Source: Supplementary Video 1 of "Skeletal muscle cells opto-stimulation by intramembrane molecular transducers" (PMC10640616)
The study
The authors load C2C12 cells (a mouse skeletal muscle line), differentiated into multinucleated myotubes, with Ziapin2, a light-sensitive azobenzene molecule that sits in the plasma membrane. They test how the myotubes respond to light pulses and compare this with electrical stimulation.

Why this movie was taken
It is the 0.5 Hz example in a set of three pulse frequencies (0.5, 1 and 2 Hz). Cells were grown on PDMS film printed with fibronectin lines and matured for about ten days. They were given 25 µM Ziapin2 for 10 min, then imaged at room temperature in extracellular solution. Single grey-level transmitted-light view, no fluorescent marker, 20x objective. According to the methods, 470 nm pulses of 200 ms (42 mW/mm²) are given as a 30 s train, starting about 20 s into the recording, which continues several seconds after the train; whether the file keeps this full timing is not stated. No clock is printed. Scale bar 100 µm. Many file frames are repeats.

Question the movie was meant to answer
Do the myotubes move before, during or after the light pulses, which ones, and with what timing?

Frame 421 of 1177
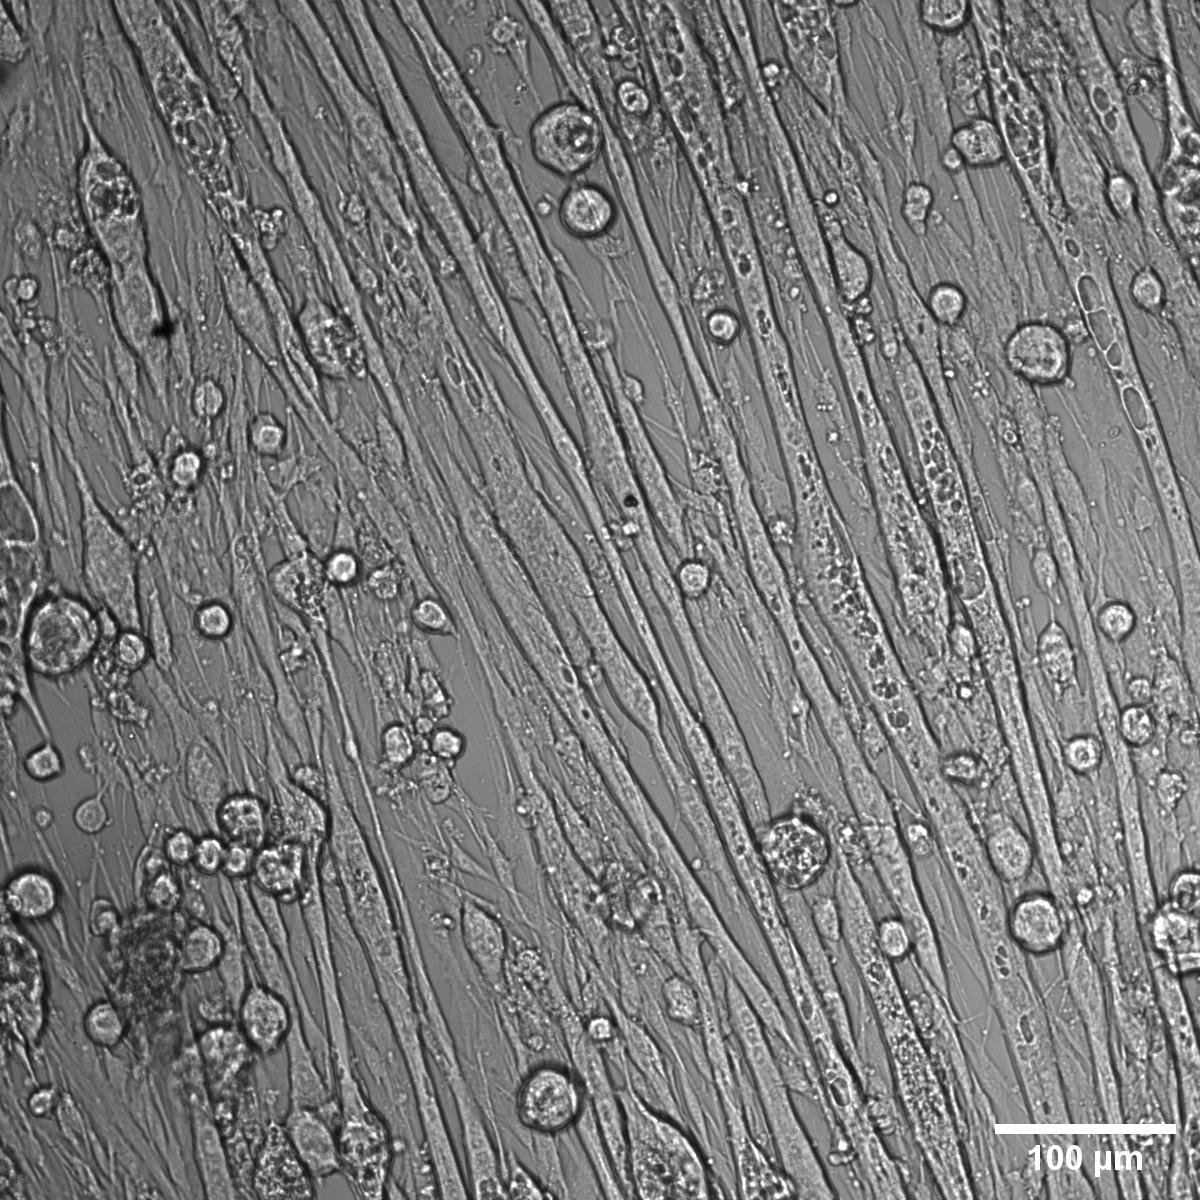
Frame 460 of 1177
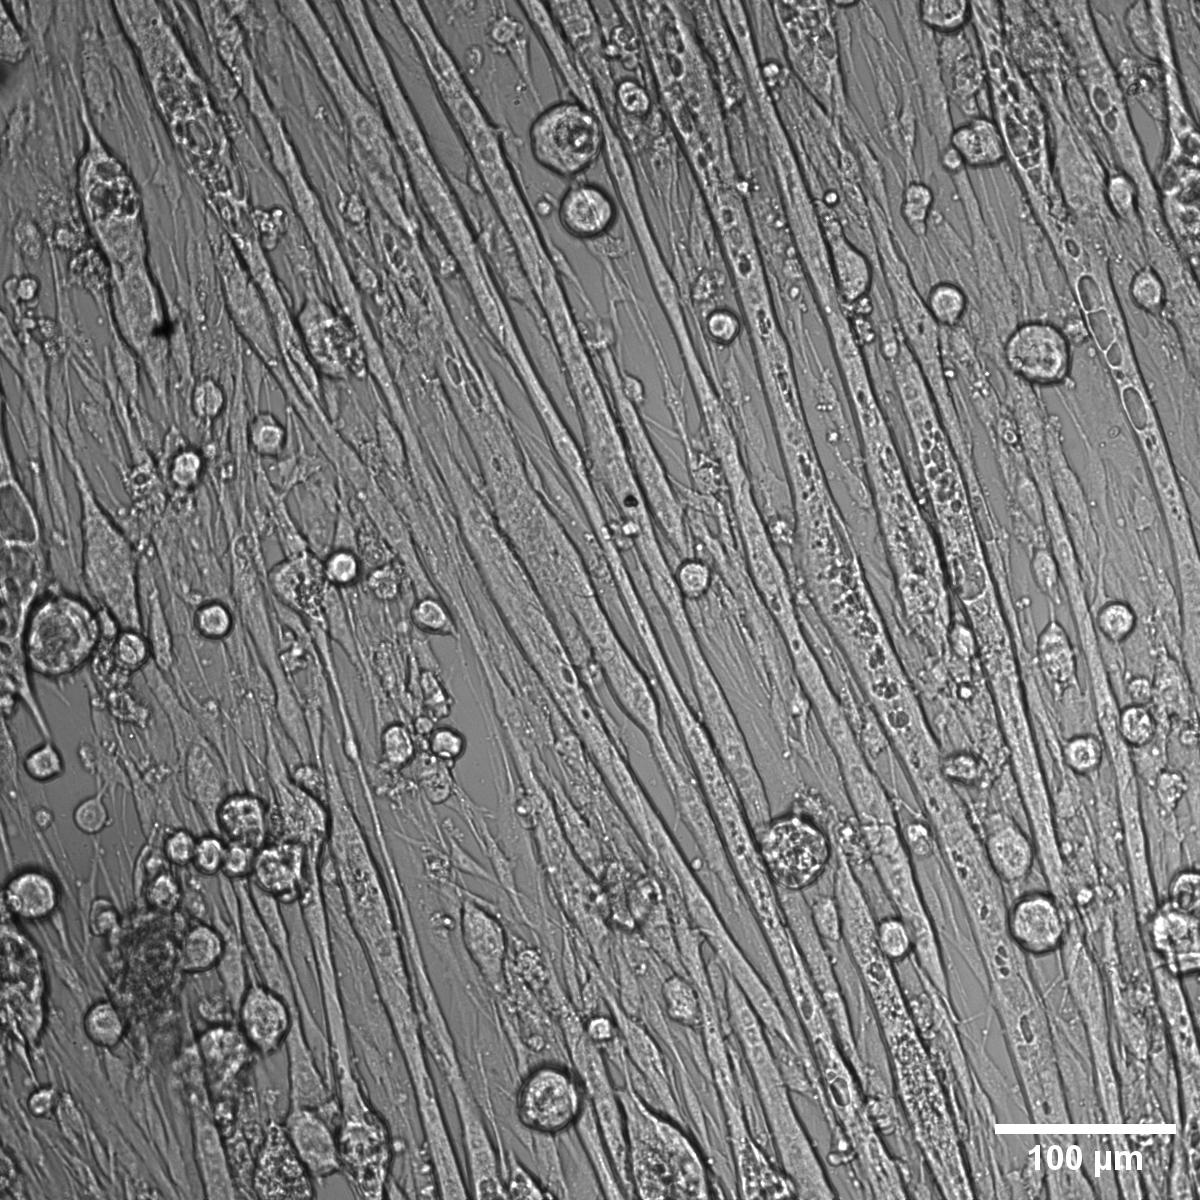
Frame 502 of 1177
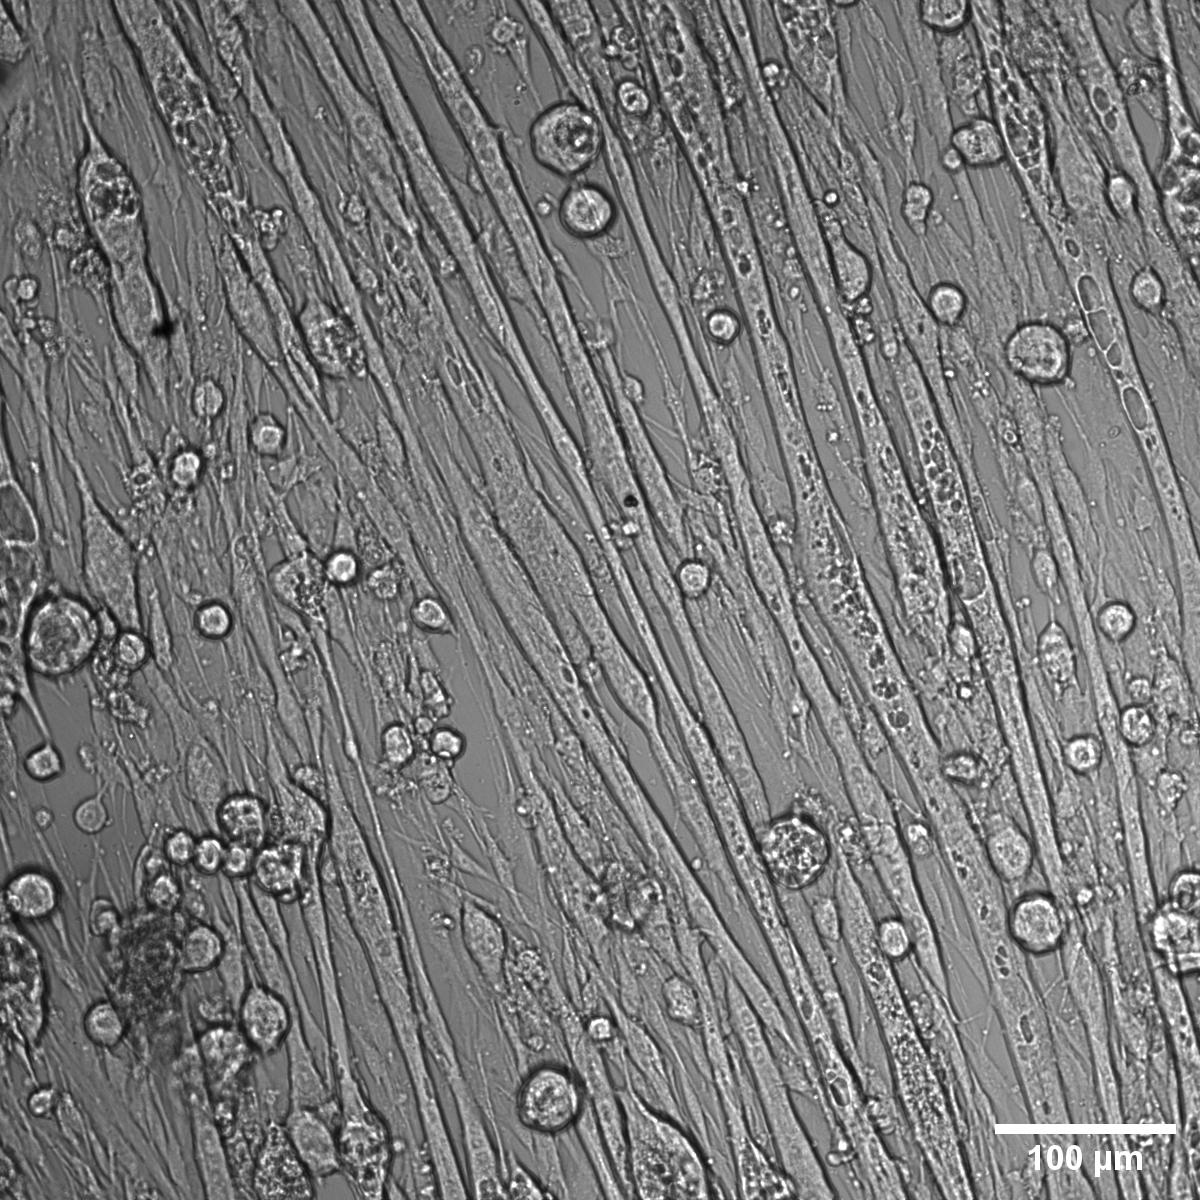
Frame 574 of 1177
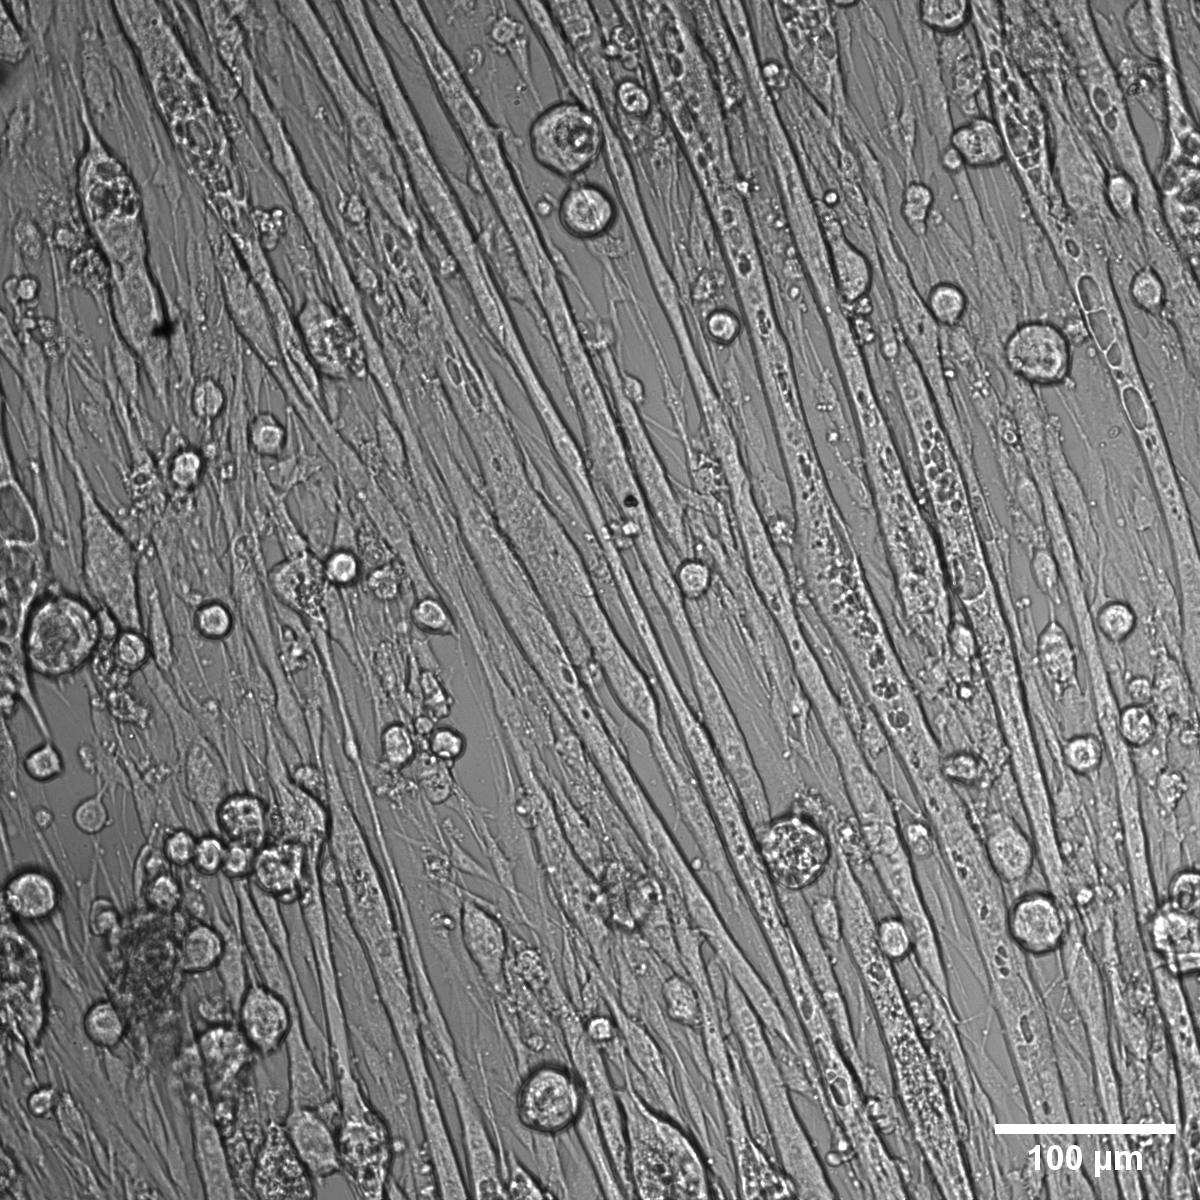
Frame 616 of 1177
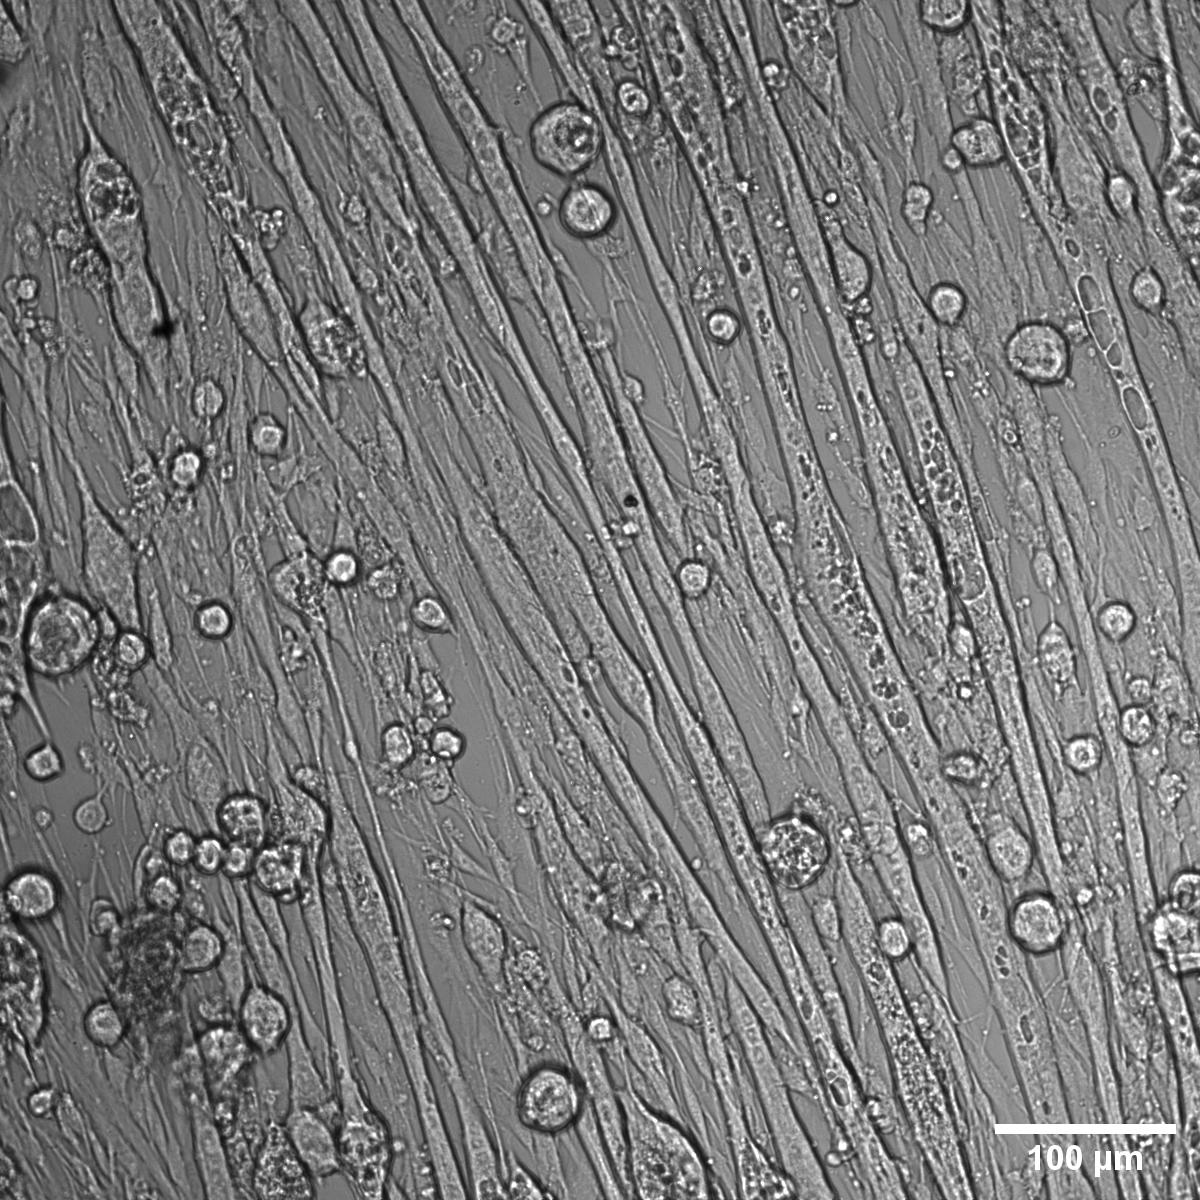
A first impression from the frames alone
Contraction waits until about the end of the 0.2 s light pulse. Frames: in all fifteen cycles the main responders stay in place for most of the lit period and begin to shorten about 0.2 s after light onset, peaking near 0.35 s. Known: once a skeletal muscle cell fires an action potential, calcium release normally follows within milliseconds to tens of milliseconds, so most of this wait probably lies before release. Inference: candidates are (a) a light-induced hyperpolarization that holds Cav1.1 closed, followed by a slow depolarization; (b) rebound firing at light-off, helped by sodium channels recovering from inactivation during the hyperpolarization; (c) calcium release or altered crossbridge activity as the membrane and dye cool after local heating. The background does not explain an off-like response. Caveat: about 393 distinct images over about 61 s means one new image roughly every 0.15 s, so a single onset is known only to about one such step. The fifteen cycles sample different phases and could be pooled to sharpen it.

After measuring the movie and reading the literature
Light-triggered muscle cells contract after differing delays
Muscle cells made light-sensitive with a membrane dye wait about 0.1 to 0.37 seconds before twitching, and although five of eight measured regions always start after the 0.2-second flash has ended, one large region in a sister movie starts about halfway through it, so switching the light off cannot be the trigger everywhere.

First, what could not be tested: pulse length never varies in the readable films, nothing electrical was recorded with movement, and no heating control or undyed movie exists. The 2 Hz film should have had 100 ms pulses (Methods), but they measure about 197 ms. The mechanism is therefore inferred.

Skeletal muscle cells normally shorten within tens of milliseconds of firing (established knowledge). The first reader saw these dye-loaded myotubes sit still through most of a 200 ms flash. The faint LED leak in the film serves as a clock: the 0.5 Hz pulses fit a periodic 200 ms model without error, and the sliding phase of distinct frames gives about 15 ms pooled sampling.

The wait is real. The two named myotubes start during the light in 0 of 30 pulses together, at about 260 ms (jitter 5 ms) and 280 ms (jitter 40 ms) after light-on. That is 60-80 ms after light-off, later than the stated 0.2 s.

The timing is not shared by all responders. Of eight measured regions in two fields, five never start in the light, one starts at its end (196 ms, 1 of 15 pulses lit), and two start within it: a weak one at 156 ms (6 of 15) and a broad, strong one in the 1 Hz film at 110 ms (23 of 30). A trigger acting only at light-off cannot explain that last region. At 2 Hz, none of seven checked patches moves during the first pulse. Latency lengthens over the train clearly in two of eight regions and moderately in two; in four the drift is small or unsupported. The early 1 Hz region shifts only about 25 ms on the same clock, which argues against clock drift.

The simplest reading is a slow climb to threshold after hyperpolarization, helped in late regions by the light-off rebound. The paper's traces show that rebound about 25-30 ms after light-off (Fig. 2b), and heart-cell work on this dye reports late depolarization, a proposed light-offset current and a contraction latency near 500 ms. Against it, two regions contract while the published trace is still below rest, and that trace shows millivolts, not spikes. A fixed delay from light-on, or heat, stays open.

A delay of this kind was therefore expected. What is left as new is its size, spread and partial drift in skeletal myotubes. Fig. 3b is too compressed to show this; I did not view Supplementary Figs S3-S4, so a trace there could show it. Next experiment: vary pulse length while following individual early and late cells.

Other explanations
(1) Light-off trigger as sole cause: about 15% for all responders; about 50% that it sets timing in the late ones. For: 5 of 8 regions never start in the light (0 of 15, 0 of 15, 0 of 15, 0 of 30, 0 of 30), and 1 starts at light-off. Against: 2 of 8 start in the light (23 of 30 and 6 of 15 pulses); latency changes under unchanged light in up to 4 of 8.
(2) Fixed delay from light-on, independent of pulse length: about 15%. Not excluded for late regions, as all readable pulses are about 200 ms; drift weakens it.
(3) Heating, or cooling at light-off: about 10%. No heating control. Against (inference): neighbouring regions under the same light differ by 150 ms and most patches do not respond.
(4) Sampling or tracking artefact: about 3%. Quiet null patches and direct difference images argue against it.
(5) Passive pull by a neighbour or a spontaneous beat: unlikely for the strong regions (response in 15 of 15 and 30 of 30 pulses), possible for the weak top-right region and part of the 1 Hz late-lower signal.

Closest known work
Nearest, opened at passages: PMC9984557, Ziapin2 in human stem-cell cardiomyocytes, with hyperpolarization, delayed depolarization, action potential, and a contraction latency from stimulation onset of about 500 ms. Same dye and same kind of delay; differs in cell type, and the passages read do not relate it to light-off.
PMC11600573 (opened at passages): mouse ventricular myocytes, 20 and 200 ms pulses; authors propose that stretch channels re-open at light offset. Same off-type idea; voltage, not movement.
PMC12820999 (opened at passages): simulation; depolarization later with longer light. No contraction.
PMC4650824 (opened at passages): channelrhodopsin C2C12 myotubes; no comparable delay in the passages read.
PMC10850502: abstract only.
Left as new: the size of the delay in skeletal myotubes, its spread between regions, one region firing mid-pulse, and drift in some regions.

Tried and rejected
2 Hz movie as a 100 ms pulse test: rejected, pulses are about 200 ms. Periodic model at 2 Hz: failed (28 misclassified frames), so each pulse was timed from its own lit frames. Whole-train folding at 2 Hz: noisy, some patches beat once per two pulses, so only the first pulse is used. Pre-pulse reference at 2 Hz: invalid, contractions overlap. Slow negative movement before onset in late regions (to -0.12 of peak at 1 Hz): relaxation or neighbour pull, not claimed as light-induced lengthening. A stray weak patch at 95 ms in the onset map was not pursued.

